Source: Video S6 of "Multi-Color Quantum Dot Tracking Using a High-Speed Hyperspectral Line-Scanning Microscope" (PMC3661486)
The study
The authors build a fast line-scanning microscope that records a full emission spectrum at each image point, and try it on membrane proteins in living cultured cells.

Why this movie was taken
It demonstrates fast 3D spectral imaging of three markers in one live RBL-2H3 cell (rat basophilic leukemia line). Blue is CellMask orange, a plasma membrane stain; green is GFP-actin; red is quantum-dot-labelled IgE (QD655) bound to its receptor FcεRI. DNP-BSA, a multivalent antigen that crosslinks the IgE, is added about 60 s into the recording (final 10 µg/ml); text at the top marks the addition. Single panel: isosurface rendering of deconvolved z-stacks, seen obliquely, with x, y and z axes in µm. Scanned volume 14.8 × 14.8 × 7.0 µm, 29 slices 0.25 µm apart; one stack every 7.72 s, 50 stacks, about 6.5 min. The printed clock runs from 0 to 378 s.

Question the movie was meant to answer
What do the cell surface, actin and labelled receptor look like in 3D over time, before and after the antigen is added?

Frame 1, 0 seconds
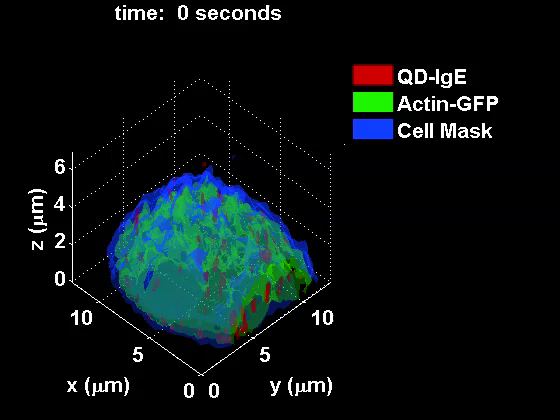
This is a resting RBL-2H3 cell, a mast cell model, primed with IgE but not yet shown antigen. Each IgE sits in an FcεRI receptor, which cannot signal strongly until multivalent antigen ties several together. In earlier work on these cells, crosslinking lets the kinase Lyn phosphorylate the receptors and recruit Syk, leading to calcium entry, degranulation, surface ruffling and receptor internalization. Cortical actin supports the surface folds and also confines receptor diffusion, so the experiment puts membrane, actin and receptor in one view before DNP-BSA arrives at about 60 s.

At this moment the cell is a dome about 5–6 µm tall, attached at its base. CellMask outlines the plasma membrane as an outer shell, and GFP-actin lies just beneath it as a cortex. That cortex rises into peaks and ridges over the upper surface, probably the actin cores of microvilli and folds, but is smoother low on the near flank. QD-IgE appears as many small, separate spots over the top and sides, as expected for receptors not yet crosslinked; their vertical stretch comes from poorer axial resolution and a z axis drawn almost twice as long per micrometre as x and y, so folds also look steeper than they are. Whether each spot is one receptor or a few cannot be told here. Along one side the scanned volume slices the cell, leaving it open so that the inner face of the actin cortex and QD-IgE show without membrane over them.

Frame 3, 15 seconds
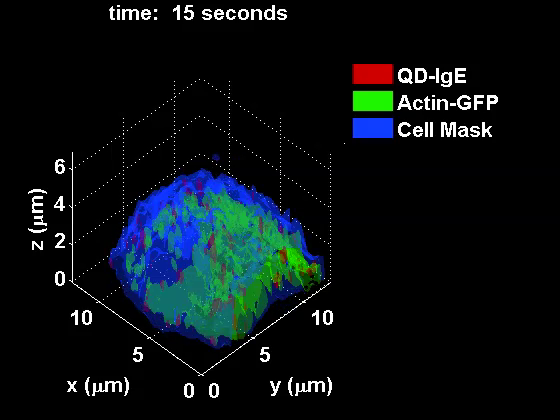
The cell is still unstimulated, yet its surface is already being remodelled. CellMask keeps a continuous shell and the dome stays about the same height, while small membrane peaks at the summit and edges change between stacks, as expected for a resting cell with dynamic folds.

The clearest change is in GFP-actin. Small gaps on the near-left flank widen until the cortex there is reduced to patches, while the ridge toward the cut side remains more continuous. Because antigen has not arrived, FcεRI crosslinking cannot be the cause. Local actin turnover may be thinning the cortex, but an isosurface shows only signal above a threshold, so modest GFP bleaching could also make the thinnest cortex drop out. The gaps therefore do not prove that actin is absent.

QD-IgE remains as scattered spots in new positions. In other studies, resting FcεRI diffuses around a micrometre in the 8 s between stacks, and quantum dots blink, so individual receptors cannot be followed here.

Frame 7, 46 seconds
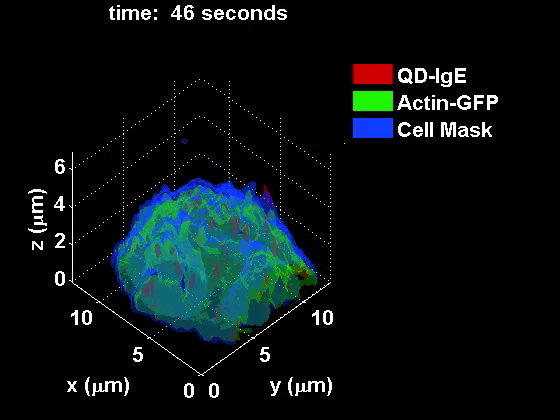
Still before antigen, the cell rebuilds or re-exposes cortex where it had seemed to thin. GFP-actin covers most of the near-left flank again within one stack, by 23 s, and only small, shrinking gaps remain at 46 s. Bleaching cannot reverse like this, so my earlier bleaching explanation is unlikely. At 23 s one remaining gap is a hole through CellMask as well; an intact cell would not lose its membrane there for a single stack, so signal hovering around the rendering threshold contributes, perhaps along with actin turnover.

The surface is also changing shape. By 39–46 s the near flank, previously smoother, has broad bulges separated by a furrow, with actin following the membrane contours. The summit is slightly lower. Local cortical contraction or fold movement could produce this, as could a small shift of the cell within the scanned volume.

QD-IgE remains in separate spots. One sits near the far shoulder at 31 s and marks a tall membrane peak there at 39 and 46 s, perhaps a microvillus or fold, so a receptor-bearing protrusion can form without antigen. With no crosslinker present, this is the cell's baseline motion, against which any antigen response must be judged.

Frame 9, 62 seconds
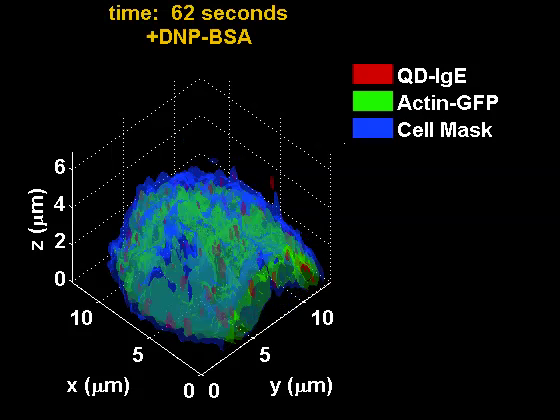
Multivalent DNP-BSA has now reached the bath and can start tying IgE–FcεRI complexes together, but the cell shows no clear antigen response yet. In earlier work on RBL cells, high antigen doses slow receptors within seconds, while ruffling and internalization take minutes. QD-IgE remains in separate spots over the top and flanks, though stacks 8 s apart could miss early slowing or small clusters.

The actin gaps on the near-left flank had already reopened by 54 s, before antigen, and the furrow there has become shallower. This recurrence supports ongoing cortical turnover or signal near threshold. At 62 s the dome stands slightly taller and an arch along the cut side deepens; a shallower one was there at 23–31 s. That side is the open face where the scanned volume slices the cell, so the arch is a view past the cortex and out through the base, not a margin pulling back. A raised underside, weak signal at the base, or a shift caused by adding liquid could all deepen it.

The tall peak on the far shoulder has lasted since before antigen and stands about 1 µm high at 54–62 s. A QD-IgE spot stays on it through 54 s, then appears above it at 62 s, probably on a protrusion too thin for CellMask to render, or detached.

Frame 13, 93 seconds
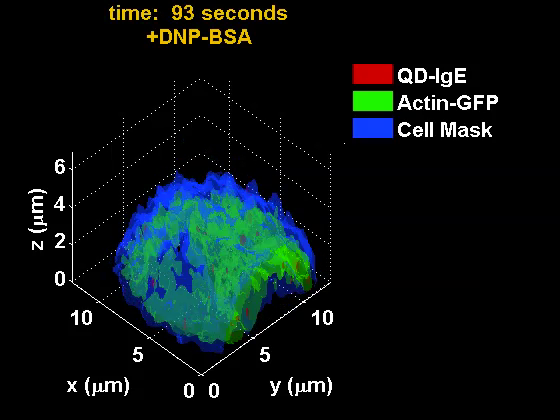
About 30 s after antigen, the cell is still reshaping its surface, with no change yet that clearly exceeds the pre-antigen baseline. A summit fold grows from 69 s, narrows to a spike with an actin core by 85 s, and is gone by 93 s. Actin polymerization probably raised it, followed by collapse or folding over. Early ruffling is possible, but peaks also came and went before antigen.

GFP-actin nearly closes the near-left flank by 85 s, then reopens in broader gaps at 93 s, continuing the earlier fluctuation. The arch in the open cut face is smaller from 69 to 85 s and larger again at 93 s, so it fluctuates and does not record a lasting shift from adding liquid.

QD-IgE spots thin abruptly at 69 s, rebound at 77 s, and are few again at 85 and 93 s. Blinking or threshold effects explain such swings better than internalization, and no large clusters are evident. At 69 s the far-shoulder peak that began before antigen is a thin CellMask spike about 1.5 µm tall, reaching almost to the raised QD-IgE spot. That favours attachment to a fine protrusion; both are gone by 77 s.

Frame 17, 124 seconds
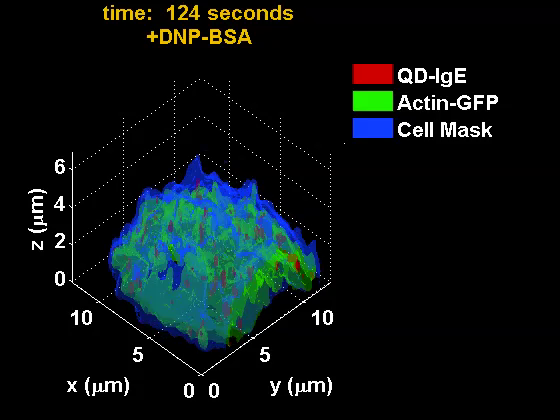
About a minute after antigen, the cell is folding its upper surface more sharply, though a sustained ruffling response is not yet established. By 124 s the dome has angular shoulders and a CellMask spike about 1 µm tall at the summit, with QD-IgE near its base. Antigen-driven actin assembly could be starting to build ruffles, but the spike appears in one stack, much like the earlier transient folds.

QD-IgE spots recover by 100 s, dip at 116 s and are numerous at 124 s, so internalization did not cause the low count at 93 s. Some spots look larger, notably near the far end of the cut side, where signal recurs in every stack. That could be crosslinked, slowed receptor, but overlapping spots or a changing threshold could look the same.

On the near-left flank, GFP-actin nearly closes at 100 s; by 108 s both actin and CellMask have a hole. A real micrometre-wide membrane rupture is unlikely in a cell that otherwise keeps its form, so weak signal near threshold now explains those recurring actin gaps better than cortical turnover alone.

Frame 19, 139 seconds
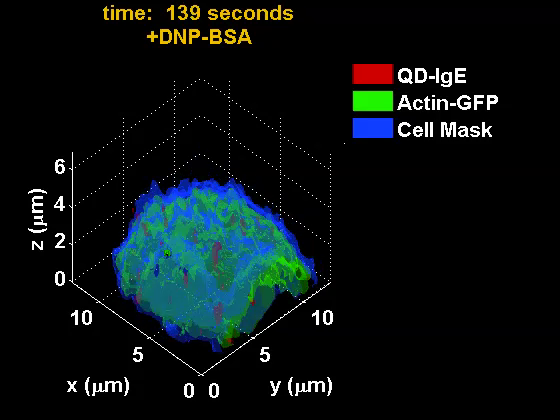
About 75 s after antigen, the cell has lost its summit spike and has not built lasting ruffles. The spike is gone by 131 s, leaving a rounder, lower dome, and by 139 s only short CellMask peaks remain along the top and shoulder. Such turnover fits brief actin-supported folds collapsing, much as they did before antigen.

QD-IgE spots are numerous at 131 s but sparser at 139 s. The bright signal at the far end of the cut side also disappears, weakening my suggestion of a stable receptor cluster there; blinking, movement or threshold effects could remove it. Two elongated spots on the near flank stay close to their 131 s positions, as slowed, crosslinked receptors might, but two stacks cannot show they are the same ones.

GFP-actin closes most of the near-left gaps by 139 s, and a furrow again separates that flank from the cut-side ridge. Both changes resemble the 46 s state, so baseline cortical remodelling still explains them.

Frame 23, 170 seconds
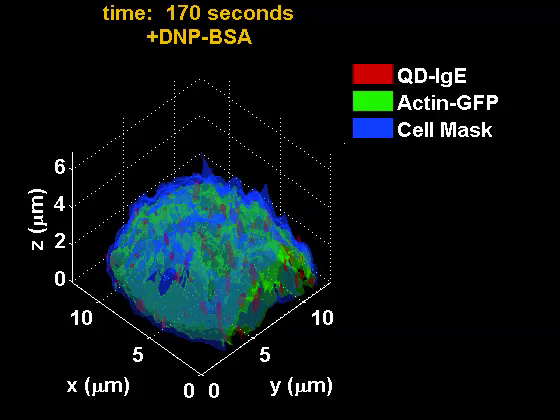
Nearly two minutes after antigen, the cell keeps raising and losing small folds, while receptor remains visible across its surface. CellMask peaks on the left shoulder at 154 s are gone by 162 s, and at 170 s a summit spike about 1 µm tall appears within one stack, while a peak already present on the opposite shoulder at 162 s stands out more sharply. Actin probably drives these projections, but such brief turnover is still not sustained ruffling.

QD-IgE is sparse at 162 s and abundant at 170 s, as rich as any stack before antigen, which argues against substantial loss so far, though spot counts cannot exclude some internalization. Signal returns at the far end of the cut side by 147 s and recurs through 170 s, so I discounted that site too strongly at 139 s. Crosslinked, slowed receptors could gather there, but several distinct spots at 170 s do not form one growing cluster.

The near-left GFP-actin gap reopens by 147 s and stays in place through 170 s. Its persistence hints at locally thin cortex, although weak signal remains possible.

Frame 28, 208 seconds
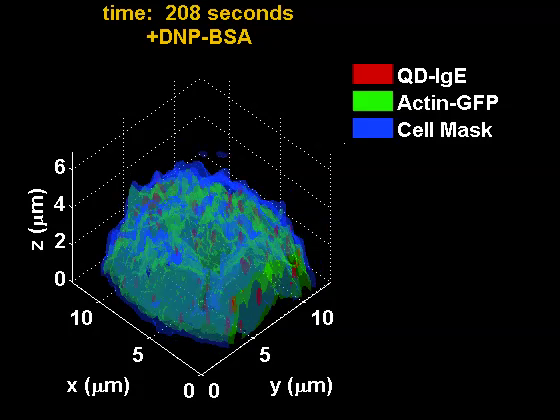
About two to two and a half minutes after antigen, the cell makes its most ruffle-like movement so far. At the far end of the cut side, CellMask rises into a tall projection at 178 s, stands away from the body as a thin upright flap about 2 µm high at 185 s, with GFP-actin in its base, and lies against the flank as a bulge by 193 s. Actin assembly probably pushed it out before it folded back. This fits antigen-driven ruffling, but one event cannot establish it.

The summit spike persists through 185 s, outlasting most earlier peaks. From 193 s the left shoulder is steep, with GFP-actin filling it, and the whole upper outline stands about 0.4 µm higher than before antigen, staying so through 208 s while the near base margin does not move. That looks like real swelling of the upper cell, not a drift of the whole cell.

QD-IgE is sparse at 178–185 s and recovers by 208 s to a normal pre-antigen level, but sparse stacks are now commoner than before antigen. It recurs at the far cut side in every stack, consistent with slowed receptor but not proof. The near-left actin gap widens until 185 s and almost closes by 208 s, so it was not permanently thin cortex.

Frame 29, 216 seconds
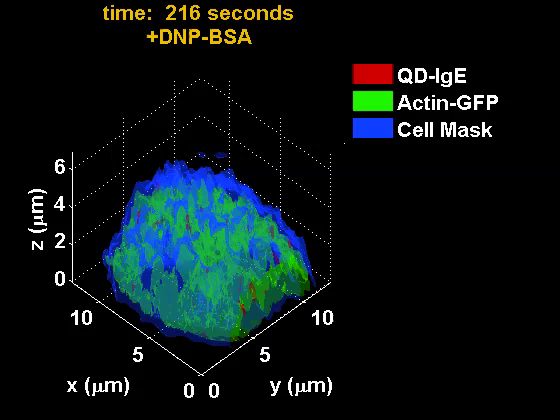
About two and a half minutes after antigen, the cell changes the relief of its whole upper surface within one stack. The furrow and smooth bulge on the near flank at 208 s give way to upright GFP-actin ridges, and CellMask gathers into short peaks at the summit. Actin-driven folding across the stimulated surface could do this, and early ruffling remains possible, but this is one stack, similar relief has come and gone before, and a noisier actin signal would also break a smooth surface into ridges.

The near-left actin gaps reopen as QD-IgE becomes sparse. The two do not move together across the movie so far: the widest gap, at 15 s, came with abundant QD-IgE. A shared loss of signal is therefore not the explanation, and receptor is unlikely to be internalized and restored on this timescale, so blinking or threshold effects in the QD-IgE signal remain likelier.

The cell keeps the raised upper outline it gained at 193 s, although CellMask now covers the left shoulder's actin peak. The arch in the open cut face is shallower.

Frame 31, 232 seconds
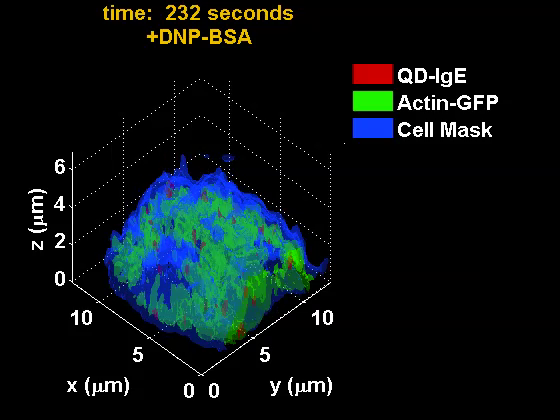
Nearly three minutes after antigen, the cell reshapes its far cut-side edge again, where the tall flap rose at 185 s. CellMask bulges outward there at 224 s, and by 232 s a thin, low lip about 1 µm long curls away beside a compact, intense GFP-actin knob carrying QD-IgE. Local actin assembly probably drives this. A second projection at the same site strengthens the case for ruffling, though the lip is seen in only one stack. The arch in the open cut face beside it deepens somewhat, so its shallowing at 216 s was temporary.

The summit also raises a peak at 224 s that becomes a roughly 1 µm spike by 232 s, with a dip beside it.

The near-left GFP-actin gaps almost close at 224 s, then open broadly at 232 s over continuous CellMask. QD-IgE is moderate in both stacks, so the gap again changes independently of it. Locally thinned cortex could explain the opening, as could weak GFP-actin signal. Receptor remains in dispersed spots, without one dominant cluster.

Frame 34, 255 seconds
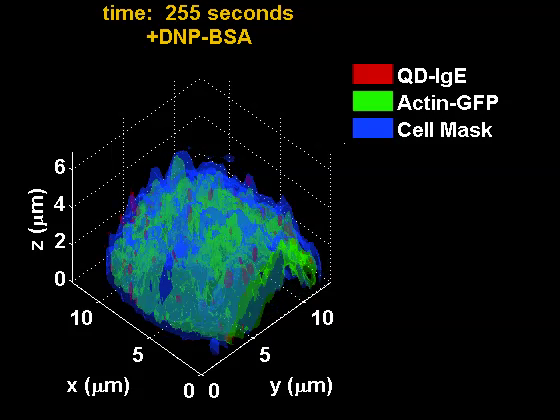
A little over three minutes after antigen, the cell is building its most sustained summit protrusion so far. The thin CellMask spike of 232 s gains a GFP-actin core by 239 s, grows by 247 s and widens at its base into a blunt fold by 255 s, with a second peak beside it. Persisting and thickening over four stacks fits continued actin polymerization more than a brief flicker. With further short peaks along both shoulders, this strengthens the case for antigen-driven ruffling, though one cell without a no-antigen control cannot prove it.

At the far cut side, the curled lip has drawn into a broad membrane bulge by 239 s; a shorter lip shows at the same place at 247 s and is gone at 255 s. The compact actin knob gives way to a longer actin band over a deepening arch, probably as local cortex reorganizes.

The near-left actin gaps narrow to a slit, but at 247 s actin and CellMask share a hole there, so weak signal contributes. QD-IgE stays dispersed, including on shoulder peaks. Several larger spots on the near flank at 255 s could be small clusters or overlapping receptors.

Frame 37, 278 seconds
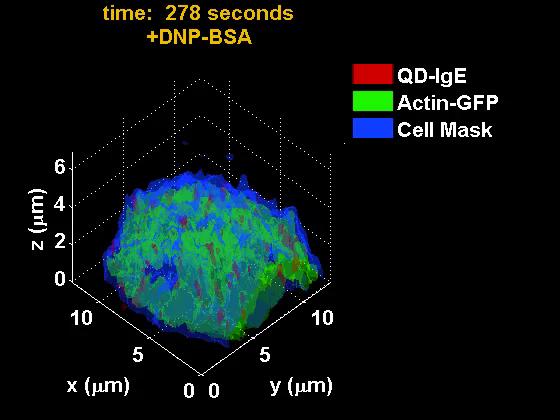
About three and a half minutes after antigen, the cell takes down its summit fold and pushes out a new one at the far cut-side shoulder. The summit loses most of its actin core by 263 s and is a low, rounded crest by 278 s, so that protrusion lasted only about 30–40 s. Meanwhile, a short shoulder peak at 255 s becomes a spike 1.5–2 µm tall at 263 s, with CellMask at its tip and GFP-actin already in its lower part. GFP-actin fills it nearly to the tip by 270 s, and it subsides into a blunt shoulder by 278 s. Actin assembly probably supported it before it collapsed or folded over. This is the third large projection near this edge, which favours a local ruffling site, although antigen dependence remains unproven.

The arch in the open cut face below becomes shallower, through a change in the cortex or a small shift. QD-IgE is sparse at 270 s but plentiful at 278 s, near the pre-antigen level, again arguing against large net receptor loss. Several spots gather near the actin-rich far edge, perhaps slowed or clustered receptors, while others stay dispersed.

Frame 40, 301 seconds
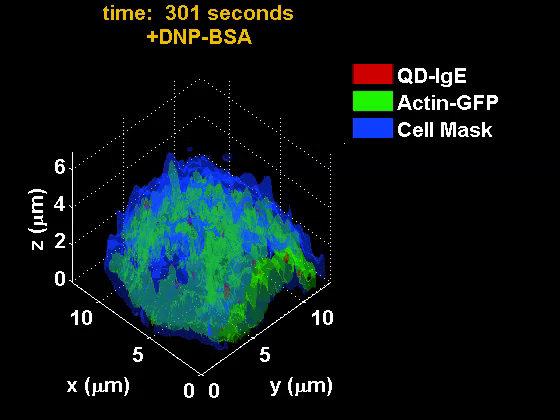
About four minutes after antigen, the cell shifts its folding back to the upper surface. A small CellMask peak left of the summit at 286 s becomes a spike over 1 µm tall by 293 s, already containing a GFP-actin core, and it persists at 301 s on a broader membrane base. Actin polymerization probably pushes it out. A blunt fold also rises on the opposite shoulder at 301 s. Large folds are now recurring at several sites, which fits antigen-driven ruffling better than my single local site, though antigen dependence remains unproven.

The arch at the cut side deepens again, while the near-left GFP-actin gaps stay open and spread upward over visible CellMask, suggesting locally thin cortex, though weak signal may contribute.

QD-IgE becomes sparse at 293 and 301 s; earlier recoveries caution against calling this internalization. One near-flank spot recurs within roughly a micrometre through all four stacks, and others along the actin-rich far edge. Slowed, crosslinked receptors are plausible, but their identity cannot be followed between stacks.

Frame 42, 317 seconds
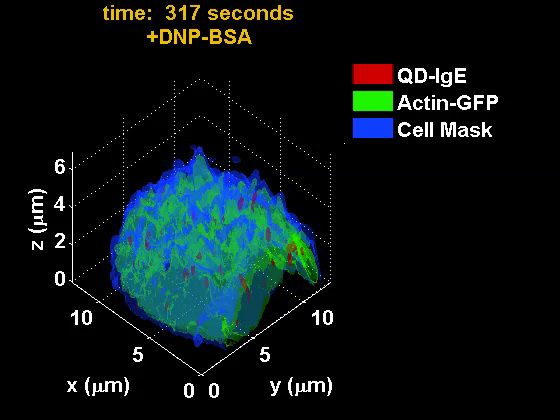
Just over four minutes after antigen, the cell moves its main protrusion to the summit. The spike left of the summit is a blunt, actin-filled peak by 309 s, beside a new peak filled with GFP-actin almost to its tip; by 317 s the first has subsided and the summit peak has broadened into a cone under a CellMask cap. Actin assembly probably supports one fold as its neighbour collapses. GFP-actin also breaks into many ridges over the upper surface, while the lower near flank stays smooth. Widespread folding fits ruffling, but similar relief appeared briefly at 216 s.

The near-left actin gaps shrink to one small opening by 309 s, so any cortical thinning there was temporary. The arch in the open cut face deepens further, to about 2 µm by 317 s, as deep as it has been. A raised underside at that face or weak signal at the base could produce this; the sliced view cannot tell them apart.

QD-IgE is still sparse at 309 s but more numerous at 317 s, so the low count at 301 s was not lasting receptor loss. Several spots crowd the actin-rich far edge, where slowed, crosslinked receptors could gather, yet many others remain dispersed.

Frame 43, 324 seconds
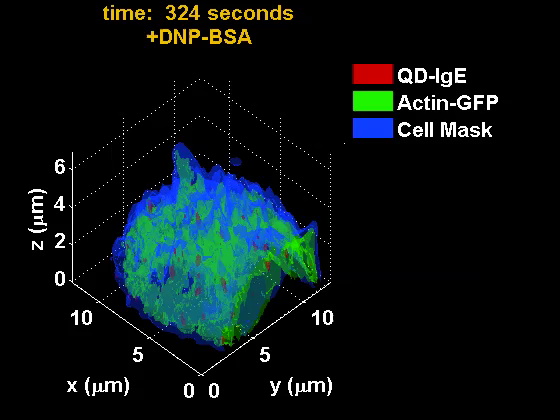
About four and a half minutes after antigen, the cell raises two actin-filled folds at once. Left of the summit, a projection about 2 µm tall stands where a fold had just subsided, with GFP-actin reaching almost to the tip under a CellMask cap. The summit cone of 317 s is gone, so it either leaned over or collapsed as this fold grew; stacks 8 s apart cannot distinguish these. At the far cut-side edge, membrane and actin rise together into an upright flap beside a notch. Actin polymerization probably drives both, and the return of large folds to these two sites strengthens the case for ruffling, though antigen dependence remains unproven.

QD-IgE no longer crowds the far edge, where only a few spots remain, so the gathering at 317 s was not a lasting cluster. Receptor is still dispersed over the flanks. Small near-left actin gaps reopen, as before, and the cut-side arch stays deep.

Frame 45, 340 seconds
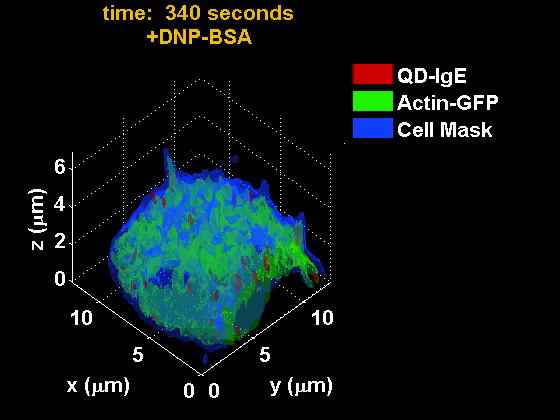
About four and a half minutes after antigen, the cell takes down one large fold and raises another near the same place. The broad projection left of the summit is only a low, actin-filled shoulder by 332 s. A narrower spike about 1.5 µm tall stands slightly farther left by 340 s, with GFP-actin running well up inside it and QD-IgE near its base. Actin probably collapsed and reassembled there, although a fold that bent over and rose again would look the same.

The far cut-side flap lasts through 332 s, then changes into a short upright peak and a thin foot curling outward, with QD-IgE on both. This persistence and reshaping fits ruffling better than a one-stack flicker. The neighbouring arch in the open cut face stays about 2 µm deep, as it has for several stacks, so it is now more lasting than its earlier fluctuations.

QD-IgE is sparse at 332 s and more numerous at 340 s, with several spots again along the actin-rich cut edge. Slowed receptors could recur there, but the spots remain separate. The near-left actin gap includes a small CellMask hole at 332 s, again implicating weak signal.

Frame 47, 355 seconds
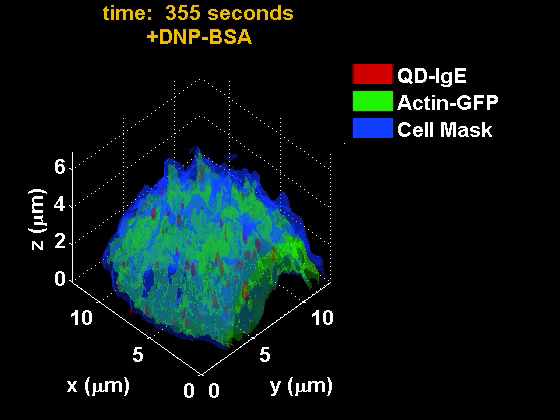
About five minutes after antigen, the cell shifts its main folding toward the summit again, but this time the older fold survives beside the new one. The spike left of the summit grows to nearly 2 µm by 347 s, then shortens to a blunt, actin-filled peak by 355 s. Meanwhile, a second GFP-actin peak rises at the summit and grows taller, with QD-IgE on it at 355 s. Actin polymerization probably supports both, and paired folds lasting more than one stack fit ruffling, though antigen dependence remains unproven. At the far cut-side edge, the upright peak of 340 s subsides into a sloping membrane shoulder, and the arch in the open face beneath stays as deep as before.

QD-IgE is sparse at 347 s, apart from one large, irregular spot on the left flank, but more numerous and dispersed again at 355 s. That spot could have been a cluster or overlapping receptors; it does not persist as one. The near-left actin gaps almost close while QD-IgE is sparse, then reopen as it recovers, so the two signals again vary independently.

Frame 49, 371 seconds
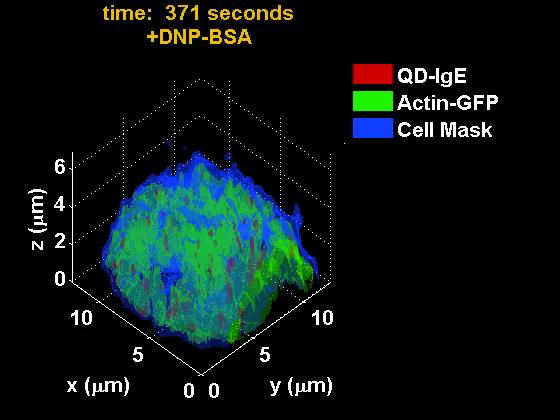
Just over five minutes after antigen, the cell takes down its paired folds. By 363 s the one left of the summit is a short peak and the summit fold is lower. By 371 s the left peak has merged into a rounded shoulder, while CellMask forms a broad cap over the remaining summit actin. Actin cores probably disassembled or folds leaned over, so even these longer-lived folds turned over within tens of seconds. At the far cut-side edge, a pointed shoulder becomes a thin CellMask spike about 1 µm tall with no visible actin core, perhaps because its actin is too sparse to render. The arch below, deep since 309 s, becomes smaller.

QD-IgE falls to a few spots at 363 s, then recovers by 371 s, still dispersed and without a dominant cluster. The recovery rules out complete loss, but typical stacks in the past minute show about half as many spots as before antigen. Partial internalization would do this, as would weaker detection or actin and membrane surfaces hiding spots. The near-left hole through both actin and CellMask at 363 s is largely covered by membrane at 371 s, again favouring weak signal over rupture.

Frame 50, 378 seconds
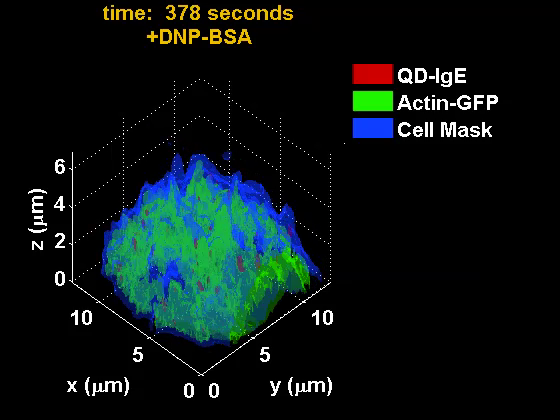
Just over five minutes after antigen, in the last stack, the cell raises folds at several sites at once. The rounded shoulder left of the summit sends up a CellMask spike about 1 µm tall, beside a lower peak with an actin core. GFP-actin sharpens into a cone at the summit and a narrow peak to its right. The thin far-shoulder spike of 371 s thickens at its base, with QD-IgE below it, so it is probably a growing fold. Actin polymerization probably drives these projections. Their number fits ruffling, but no later stack shows whether they last.

QD-IgE is sparser again, yet spots remain dispersed. Spot numbers recover repeatedly but on average end lower than before antigen, which fits some internalization without showing it. The near-left actin gap persists over visible membrane.

Across the movie, most of the larger folds, and all the large actin-cored ones, appear after antigen, and the upper outline has stood about half a micrometre higher since 193 s, consistent with FcεRI-driven actin remodelling. One receptor-tipped peak did form before antigen and last about 25 s, so the resting cell can also make lasting protrusions. The short baseline and lack of a no-antigen control leave causation open, and no lasting receptor cluster is resolved.

